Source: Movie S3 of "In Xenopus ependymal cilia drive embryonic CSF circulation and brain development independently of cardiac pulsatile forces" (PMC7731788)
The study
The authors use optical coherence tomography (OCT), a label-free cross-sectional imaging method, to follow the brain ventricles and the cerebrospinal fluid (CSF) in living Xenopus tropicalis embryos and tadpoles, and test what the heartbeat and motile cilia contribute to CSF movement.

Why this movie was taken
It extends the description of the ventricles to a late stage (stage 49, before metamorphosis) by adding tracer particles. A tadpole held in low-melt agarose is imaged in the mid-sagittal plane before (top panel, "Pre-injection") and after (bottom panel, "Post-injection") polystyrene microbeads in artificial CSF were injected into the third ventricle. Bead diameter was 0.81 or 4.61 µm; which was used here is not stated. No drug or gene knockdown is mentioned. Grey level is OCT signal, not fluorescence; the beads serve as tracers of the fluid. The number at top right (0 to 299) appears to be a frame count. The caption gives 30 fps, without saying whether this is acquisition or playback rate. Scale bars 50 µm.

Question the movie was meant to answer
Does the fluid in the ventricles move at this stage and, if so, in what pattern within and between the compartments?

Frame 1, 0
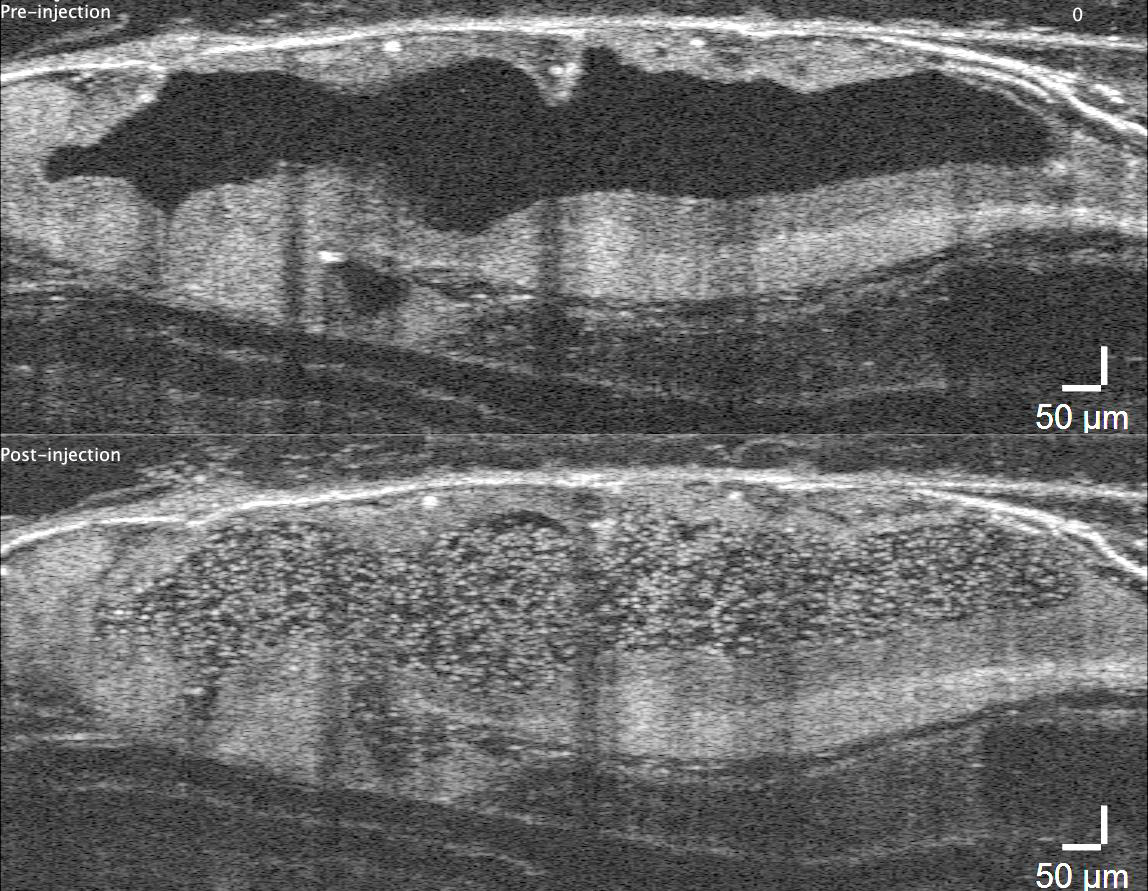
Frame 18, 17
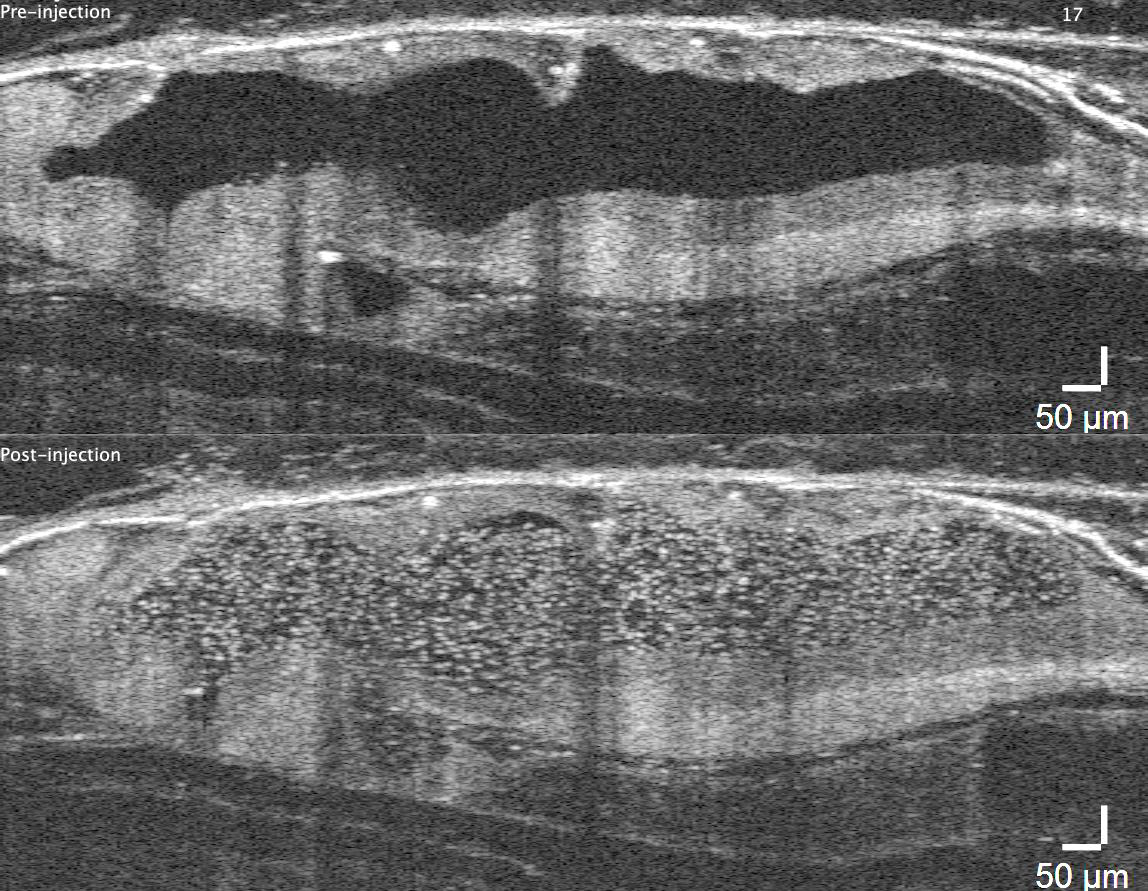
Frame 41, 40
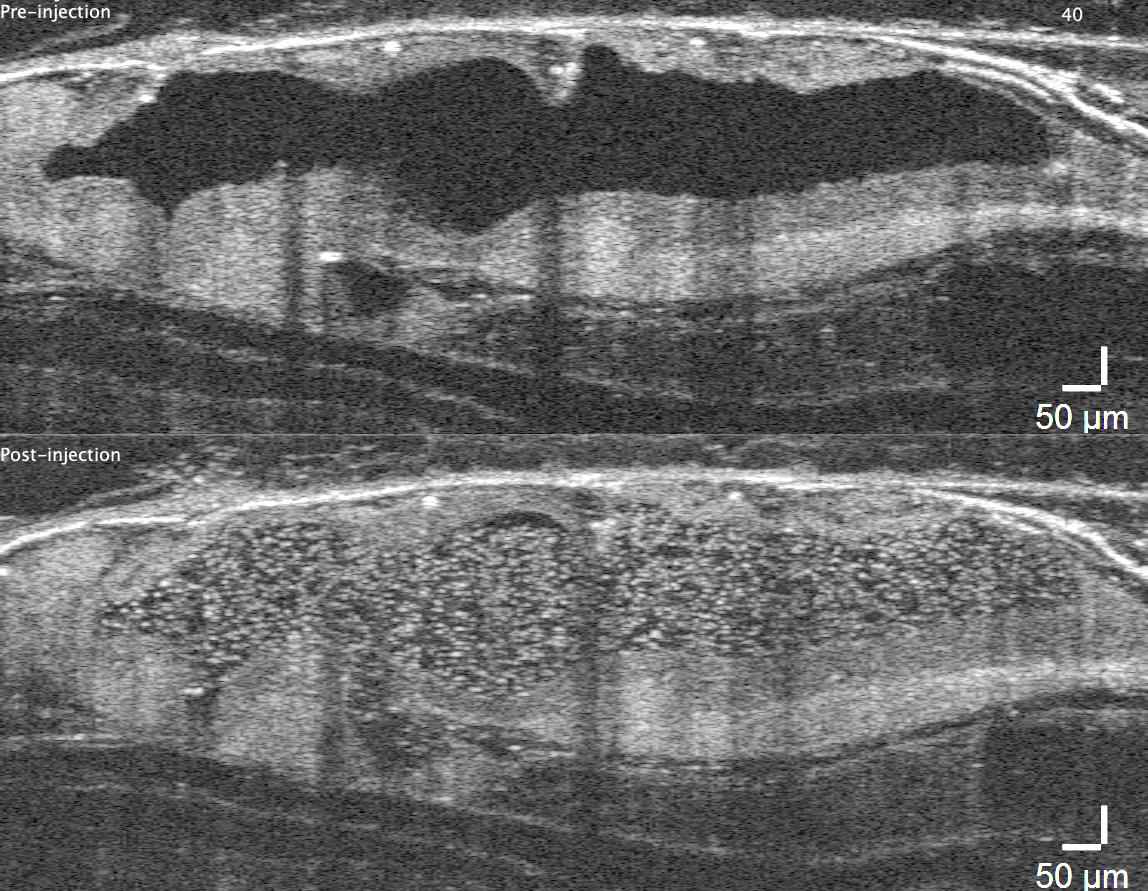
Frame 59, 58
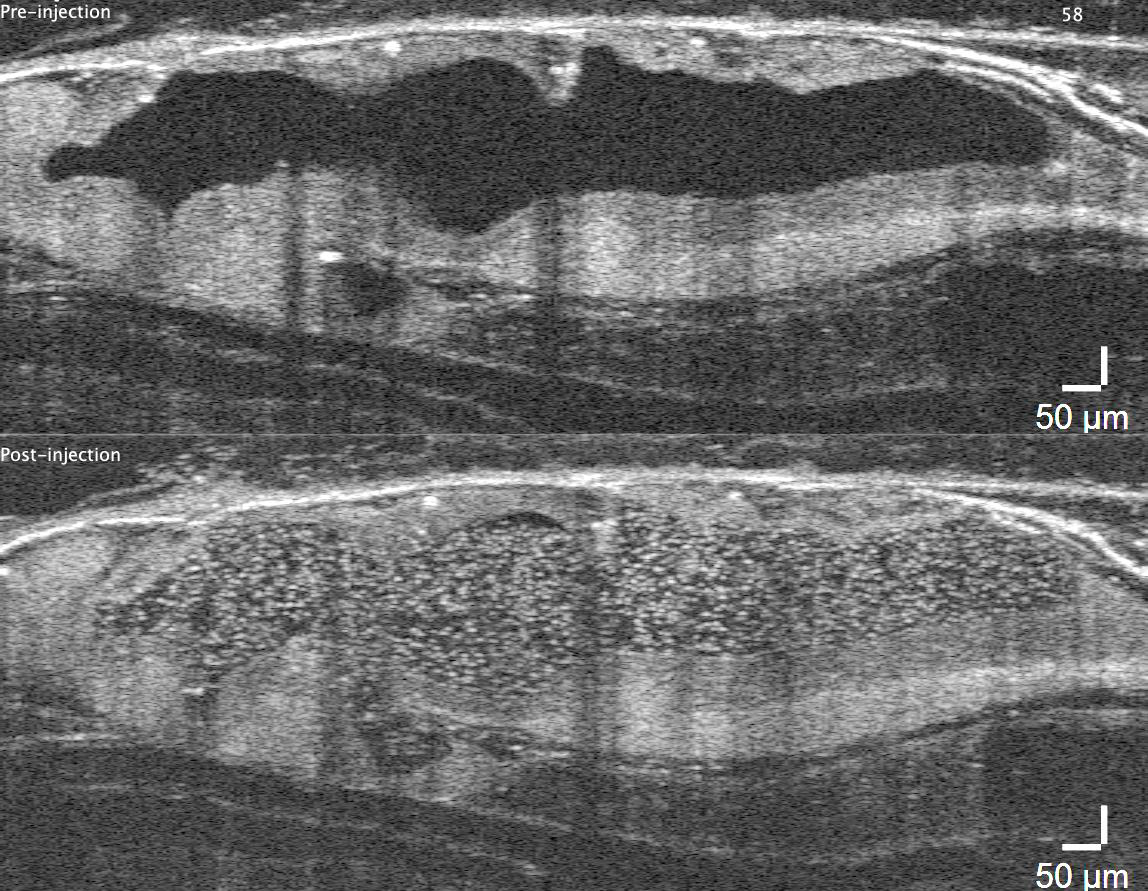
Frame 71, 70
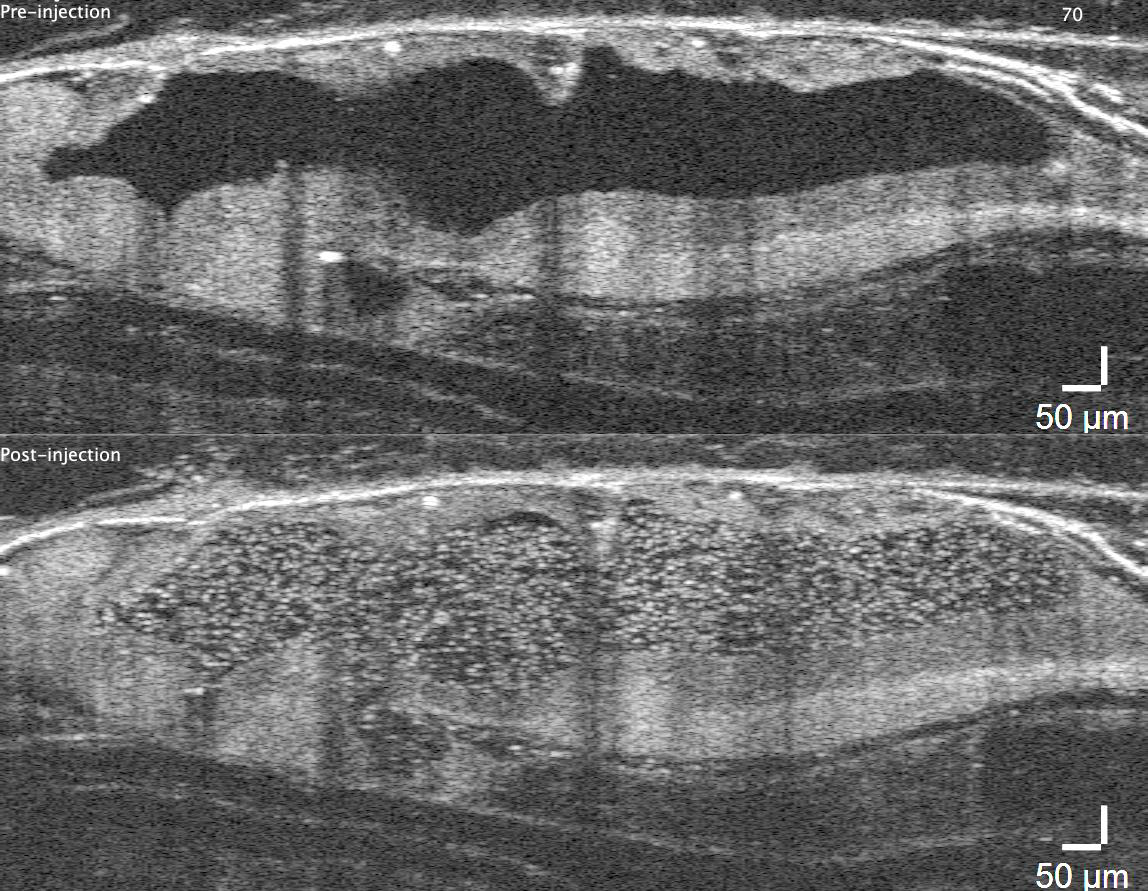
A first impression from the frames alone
Two-lane counterflow lets compartments exchange CSF while each keeps its own circulation. Beads go headward in the upper or middle part of each junction while others go tailward along its lower part, with no reversal (notes). This differs from the simple one-way drainage often drawn for CSF. Opposed lanes within a narrow junction would allow strong exchange with little net flow, and shear between the lanes should mix the streams. The tadpole could thus tune the mixing between brain regions through the polarity of wall cilia, without changing secretion. The last step is inference.

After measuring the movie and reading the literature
Two-way fluid lanes between tadpole brain chambers, already reported
In a living tadpole brain, fluid streams toward the head along the upper part of each of two passages between chambers and toward the tail along the floor at the same time, without sustained reversal, which this paper and a 2012 study already report.

What the wider claim most needs was not tested: whole-section flux, dye exchange, and which cilia drive which lane. The observation itself is sound. At 2 of 2 junctions in this one tadpole, fluid runs headward in the upper part of the lumen and tailward along the floor at the same time. Peaks were -1.8/+2.4 (x=345) and -2.4/+4.6 px/frame (x=365) between third and midbrain ventricles, and -1.7/+4.8 (x=600) and -1.6/+3.5 (x=615) between midbrain and hindbrain. Lane cores kept their sign across ten 30-frame blocks, shuffled frames gave almost no correlation, and drift was at most 0.6 px. The +4.8 peak rests on low correlation. The flow map joins the lanes to circulations within the chambers.

Of five other movies opened, two stage 49 recordings show both junctions (possibly one animal), a stage 46 recording shows one junction clearly and the other only noisily, stage 30 shows none, and the heart-ablation movie could not be profiled.

The best explanation is ordinary: wall cilia push fluid along the surfaces of an almost closed cavity and the rest of the section carries the return. In the single vanadate series all four lanes slowed but none stopped; three partly recovered after washing and the midbrain-hindbrain tailward lane did not. Cilia as cause therefore rests largely on the paper. A zebrafish central-canal model shows how one-sided cilia give zero-flux counterflow.

The wider interpretation holds in part. Counterflow does carry material: in an earlier frog study beads injected in the fourth ventricle reached the third within 30 s. Separate circulations are suggested by in-plane pathlines with a closed midbrain core, but tracks stall at walls and 47% of midbrain seeds left at some time. Net flow cannot be read from one plane: imbalance ran from 0.04 to 0.42 of gross across the junction lines. Shear alone does not mix steady laminar streams, and tuning by cilia polarity is untested.

The finding is not new. The caption of this movie says dorsal flow goes rostral and ventral flow caudal, and the Results heading calls it "bidirectional intercompartmental mixing". Fig. 3 and movie S5 draw both lanes. The same aqueduct pattern was published in Xenopus in 2012 (n=22), repeated in 2013, and seen by OCT in 2019 with continuous mixing and a slower dorsal lane.

All that is left is a depth profile in one animal. I score it low: correct, but already the main message of its source.

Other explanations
1. Heartbeat or to-and-fro flow averaged into lanes: the lane cores keep their sign in the 30-frame blocks and no strong periodicity is seen; the paper finds no effect of heart removal; my own vectors in S8 were too sparse to test it. About 2%.
2. Net one-way drainage with an out-of-plane return: both lanes lie in one plane, which speaks against it as a replacement, but in-plane imbalance reaches 0.42 at one line and the whole section was not measured. About 8%; a superposed net flow is not excluded.
3. Artefact (drift, correlation aliasing, bead settling, injection transient): drift <=0.6 px, lags 1 and 2 agree at the 3rd-midbrain lines, shuffled null fails, speed is steady; native particles show it at the stage 46 midbrain-hindbrain junction. About 1%.
4. Body movement or injection pressure: head in agarose, steady flow, slowed by vanadate in one series. About 4%.

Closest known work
Nearest: PMC3350447 (Mogi 2012, passages read): same finding in X. laevis stage 47-49: beads in the aqueduct move rostrally dorsally and caudally ventrally (n=22), and beads injected in the fourth ventricle pass to the third within 30 s. Differs: fluorescence viewed from above, no cross-sectional profile. Left as new: only the depth profile and in-plane balance in one animal.
PMC3848805 (foxj1 study 2013, passages read): dorsal rostral, ventral caudal bead movement "as previously described".
PMC6470164 (Date 2019, same group, passages read): five flow fields by OCT, continuous mixing between ventricles, dorsal midbrain flow slower than ventral; stage 45, native particles.
PMC6989091 (Thouvenin 2020, passages read): bidirectional flow from ventral cilia plus zero net flux; zebrafish central canal, not ventricles.
PMC12344991 (2025, passages read): zebrafish Stokes model with cilia traction, partial compartmentalisation, advection/diffusion balance quantified.
PMC4915066 (Fame 2016, passages read): photoconverted Kaede between zebrafish ventricles, the kind of test the first reader proposes; finds directional movement.
PMC7731788: the source, passages read.

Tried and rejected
Shuffled-frame null and lag-2 check at the 3rd-midbrain lines: passed. Tissue drift, single-pair reversals and periodicity: nothing strong, 5.7% contrary pairs in one window. In-plane flux as net exchange: rejected, as it changes between neighbouring lines (0.11 to 0.42). Pathlines as exchange rates: rejected, tracks stall at walls. Stage 46 3rd-midbrain profile: noisy. Recovery of all lanes after vanadate: rejected, 3 of 4 only. S8 vectors: too sparse. No search hit for Miskevich 2010 or for the zebrafish ciliary compartmentalisation paper, so neither was opened.

